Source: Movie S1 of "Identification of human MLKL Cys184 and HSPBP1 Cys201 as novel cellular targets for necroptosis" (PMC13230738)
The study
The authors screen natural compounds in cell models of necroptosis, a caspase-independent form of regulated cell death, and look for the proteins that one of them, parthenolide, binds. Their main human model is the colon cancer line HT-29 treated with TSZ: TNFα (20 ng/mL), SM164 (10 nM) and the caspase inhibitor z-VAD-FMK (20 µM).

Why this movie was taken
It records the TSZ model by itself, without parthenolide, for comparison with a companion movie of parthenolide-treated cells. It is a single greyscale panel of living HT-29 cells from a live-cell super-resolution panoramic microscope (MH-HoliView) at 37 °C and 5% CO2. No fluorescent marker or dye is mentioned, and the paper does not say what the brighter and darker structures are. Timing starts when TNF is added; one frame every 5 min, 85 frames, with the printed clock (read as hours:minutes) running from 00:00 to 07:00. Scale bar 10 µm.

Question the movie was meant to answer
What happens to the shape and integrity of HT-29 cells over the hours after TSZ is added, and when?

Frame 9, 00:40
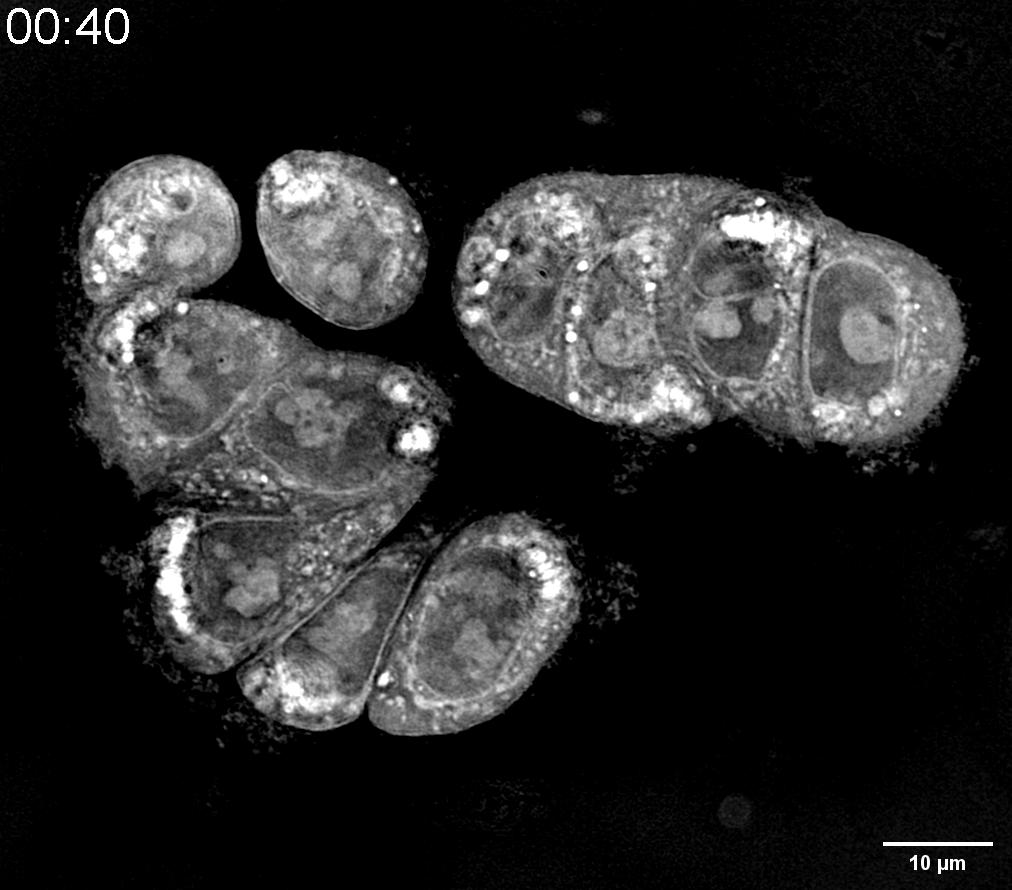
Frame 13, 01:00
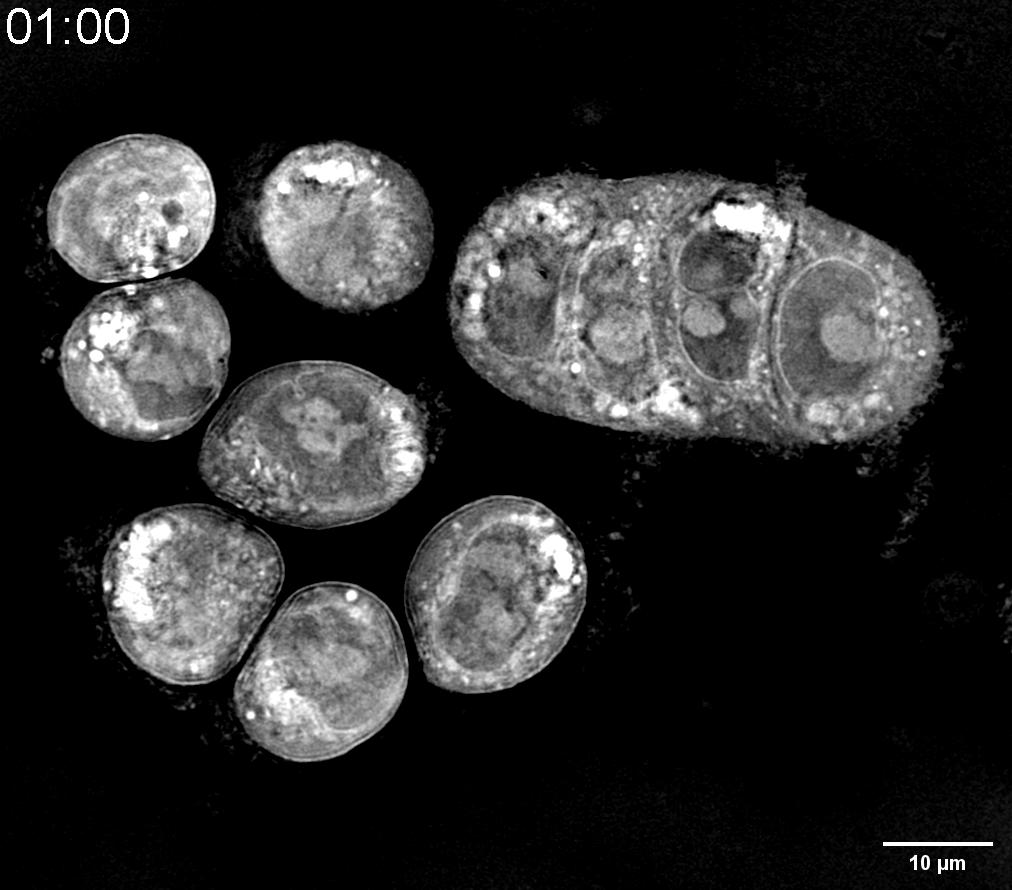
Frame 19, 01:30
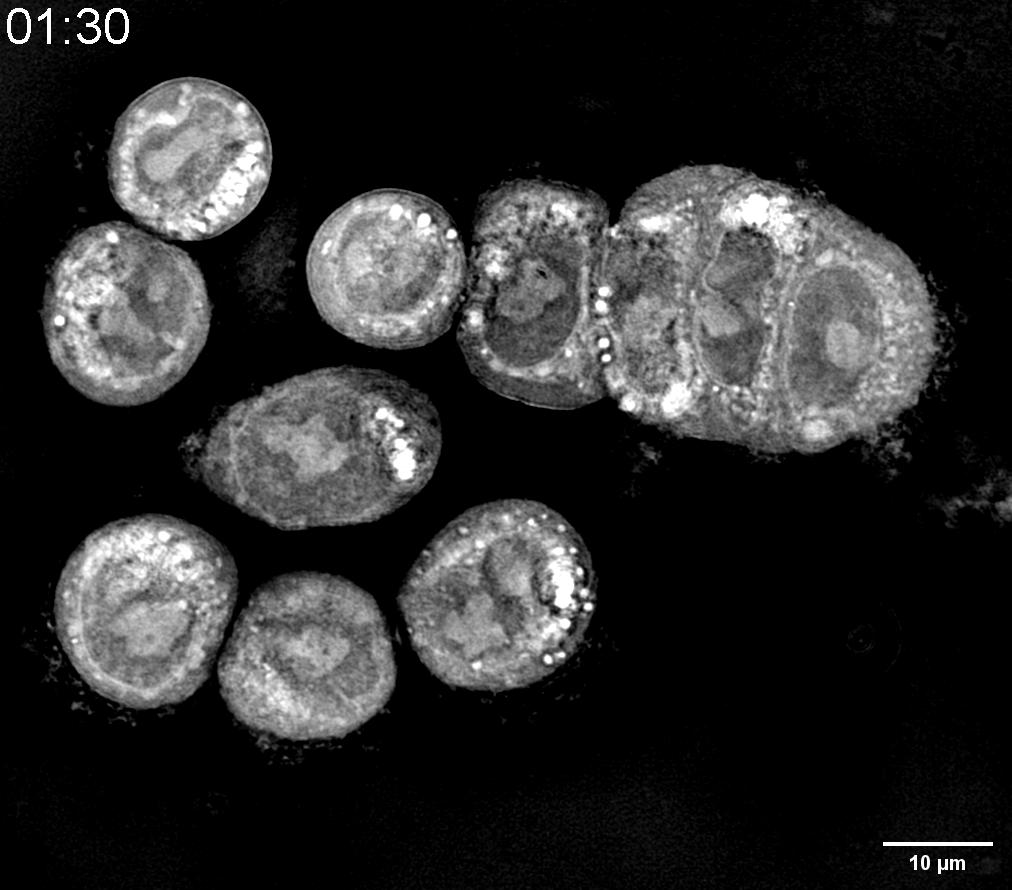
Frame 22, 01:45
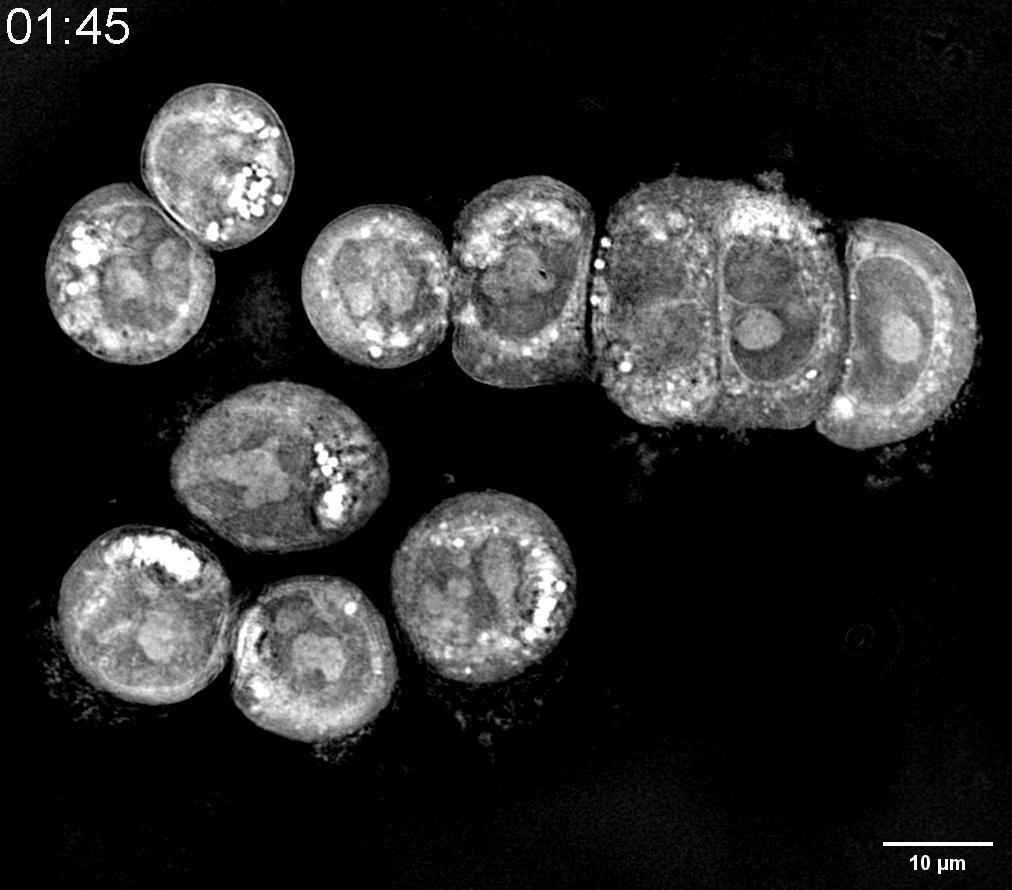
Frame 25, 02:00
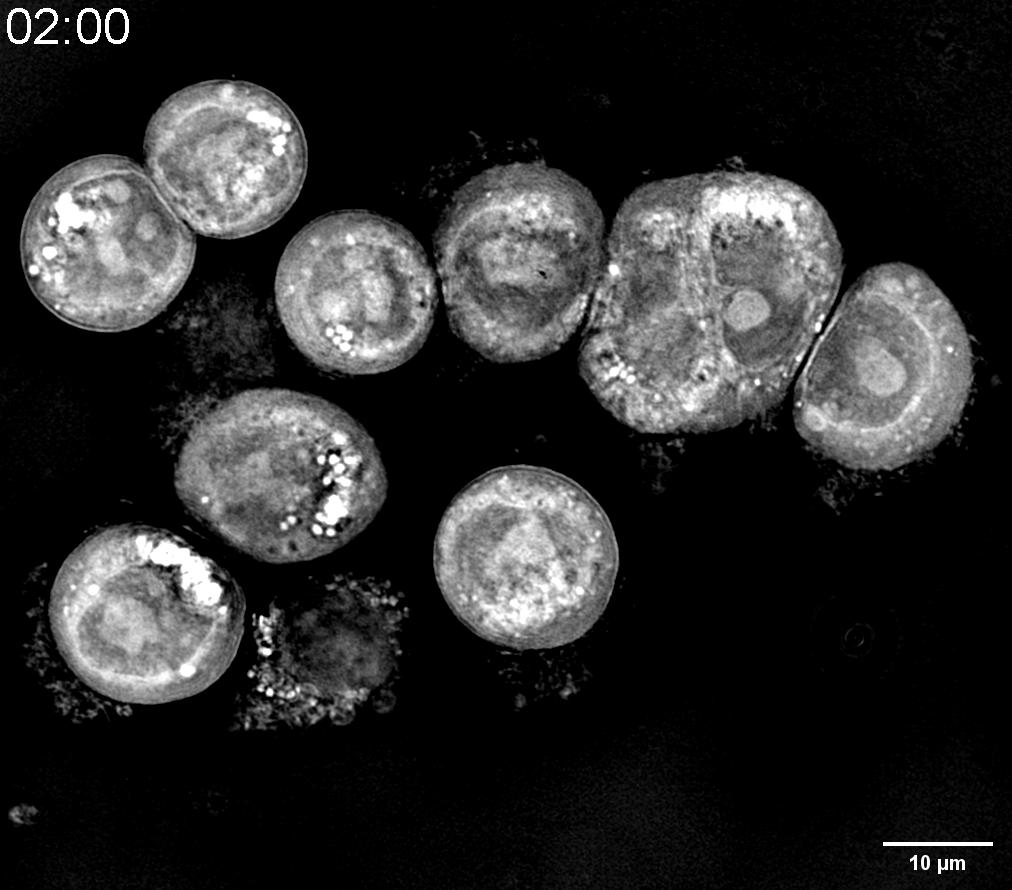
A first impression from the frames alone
Loss of contact may start or mark a delay to lysis: cells that stay joined longest die last. Frames: the seven-cell island opens from 00:25, is fully separated by 01:00, and lyses from 02:00 to 02:50. In the smaller island the two end cells cleave away at about 01:30-01:45 and lyse by 03:35 and 03:25. The central pair opens only by 03:15 and lyses by 04:55 and 06:00. Every cell ruptures at least about an hour after its contact opens, with many lags near 1.5-2 h, and none ruptures while still broadly joined. This goes beyond the island-level order in the notes because it also broadly holds within the smaller island, although the two end cells swap order. Inference: intact junctions may restrain the death signal, or one upstream signal may set both times. Eleven cells in two islands cannot separate these.

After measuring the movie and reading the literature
Cell groups that separate first burst first
In two films of colon cancer cells driven into necroptosis, the groups of cells that came apart earlier burst earlier, but within a group a cell's own moment of separation predicted its bursting weakly or not at all.

What cannot be tested comes first: no movie breaks or protects junctions, and there is no untreated or MLKL-deficient film. The cause therefore stays open.

HT-29 cells grow as tight islands. After TSZ they come apart, round up and burst. I timed separation and bursting in 22 cells of two TSZ films; bursting agreed with the largest intensity drop in 21 of 22.

What is seen is an order between groups. In the main film every cell of the early-opening island bursts before every cell of the late one (28 of 28 pairs). In S3 the upper block opens first and bursts first in 28 of 30 pairs. These pairs share cells: they amount to two contrasts, and I drew the S3 blocks after looking. Within groups the relation is weak, 24 concordant, 14 discordant and 14 tied of 52. In the seven-cell island it is 10 against 8, and timing from separation is no tighter than timing from TNF, although openings there span only 20 min.

Several measurements go against the first reader. The delay is at least an hour in 18 of 22 cells, with a range of 25-295 min. One S3 cell bursts pressed against two neighbours, and main cell A re-apposes to C before bursting. Adjacent cells do not burst closer together than shuffled ones.

One goes against my own first report. Under parthenolide all six contacts in S2 narrow to a cleft without any of four cells bursting, and the lower pair in S4 also opens a cleft. Clefts alone are therefore not specific to death; what those two fields lack is the wide scattering of TSZ cells. Also, bulk phospho-MLKL is little raised at 2 h (Fig. 4A), after most cells have separated, so I lower the idea that separation lies downstream of MLKL phosphorylation.

I keep, at about even odds, that islands or blocks run at different speeds and that contact loss marks group progress. A shared upstream cause is inference. Junctional restraint remains possible: in PMC7305196, disturbing ZO-1 organisation sensitises HT-29 cells, though adjacent cells there die faster.

The source paper gives shrinking, rounding and rupture, at later times than its movie, and no contact timing in the text and figures I saw. Supplementary Fig. 5A could not be opened. What is left as new is modest: a group-level order, repeated once.

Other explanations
1. Junctions restrain lysis and their loss releases it. About 0.15. For: group order; published sensitisation when ZO-1 organisation is disturbed and protection when preserved (PMC7305196). Against: seven-cell island 10 concordant v 8 discordant of 21; S3 j lyses pressed to neighbours; S2 clefts open with 0 of 4 lysed, though PTL may block death elsewhere. Untested: junction reporter or calcium chelation.
2. Death passes between neighbours, synchronising groups. About 0.07. Tested: lysis times of adjacent cells were no closer than shuffled ones (main p 0.61; S3 within blocks 0.90; S3 whole island 0.13). Small samples do not exclude it.
3. Chance, position, or local conditions, with only two group contrasts. About 0.25. For: main stratified p 0.19-0.67; S3 blocks were drawn afterwards. Against: same direction in both films. Overlaps with the kept reading.
4. Imaging artefact. Under 0.03: lysis frames agree with an intensity drop in 21 of 22 cells; no repeated frames.

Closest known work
PMC7305196 (opened, passages) is nearest. Same: HT-29, TNF + Smac mimetic + caspase inhibitor, time-lapse, junctions matter to death timing; junctional phospho-MLKL; adjacent cells die about 25% faster; a peptide preserving ZO-1 organisation protects and one disturbing it sensitises. Differs: no passage read times visible contact loss against lysis per cell. Left as new: only the group-level order in two films and its weakness within groups. The known adjacency effect runs opposite to 'staying joined delays death'.
Abstracts only, not opened: PMC8413278 (label-free holography of necroptosis), PMC10928192 (single-cell TNF heterogeneity review), PMC4696517 (actomyosin rounding in mitosis).

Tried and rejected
Fixed per-cell delay: rejected (25-295 min). One-hour minimum: 18 of 22 only. Never while joined: fails for apposition (S3 j; main A re-apposed). Within-group prediction: 24 concordant, 14 discordant, 14 tied of 52, leaning positive but weak. Neighbour synchrony: not found. Clefts absent under inhibitors: rejected by the neck measure in S2 and the S4 lower pair; this came out against my first report. Opening downstream of phospho-MLKL: weakened by Fig. 4A timing. Neck measure is threshold-dependent for touching round cells (H, K, h, j, k shift by up to about an hour). p values treat cells as independent and are optimistic. S3 f-h near the left edge and i (out of focus at 04:30, gradual fade) have less certain lysis times. Searches on density, detachment and junctions found no nearer paper.

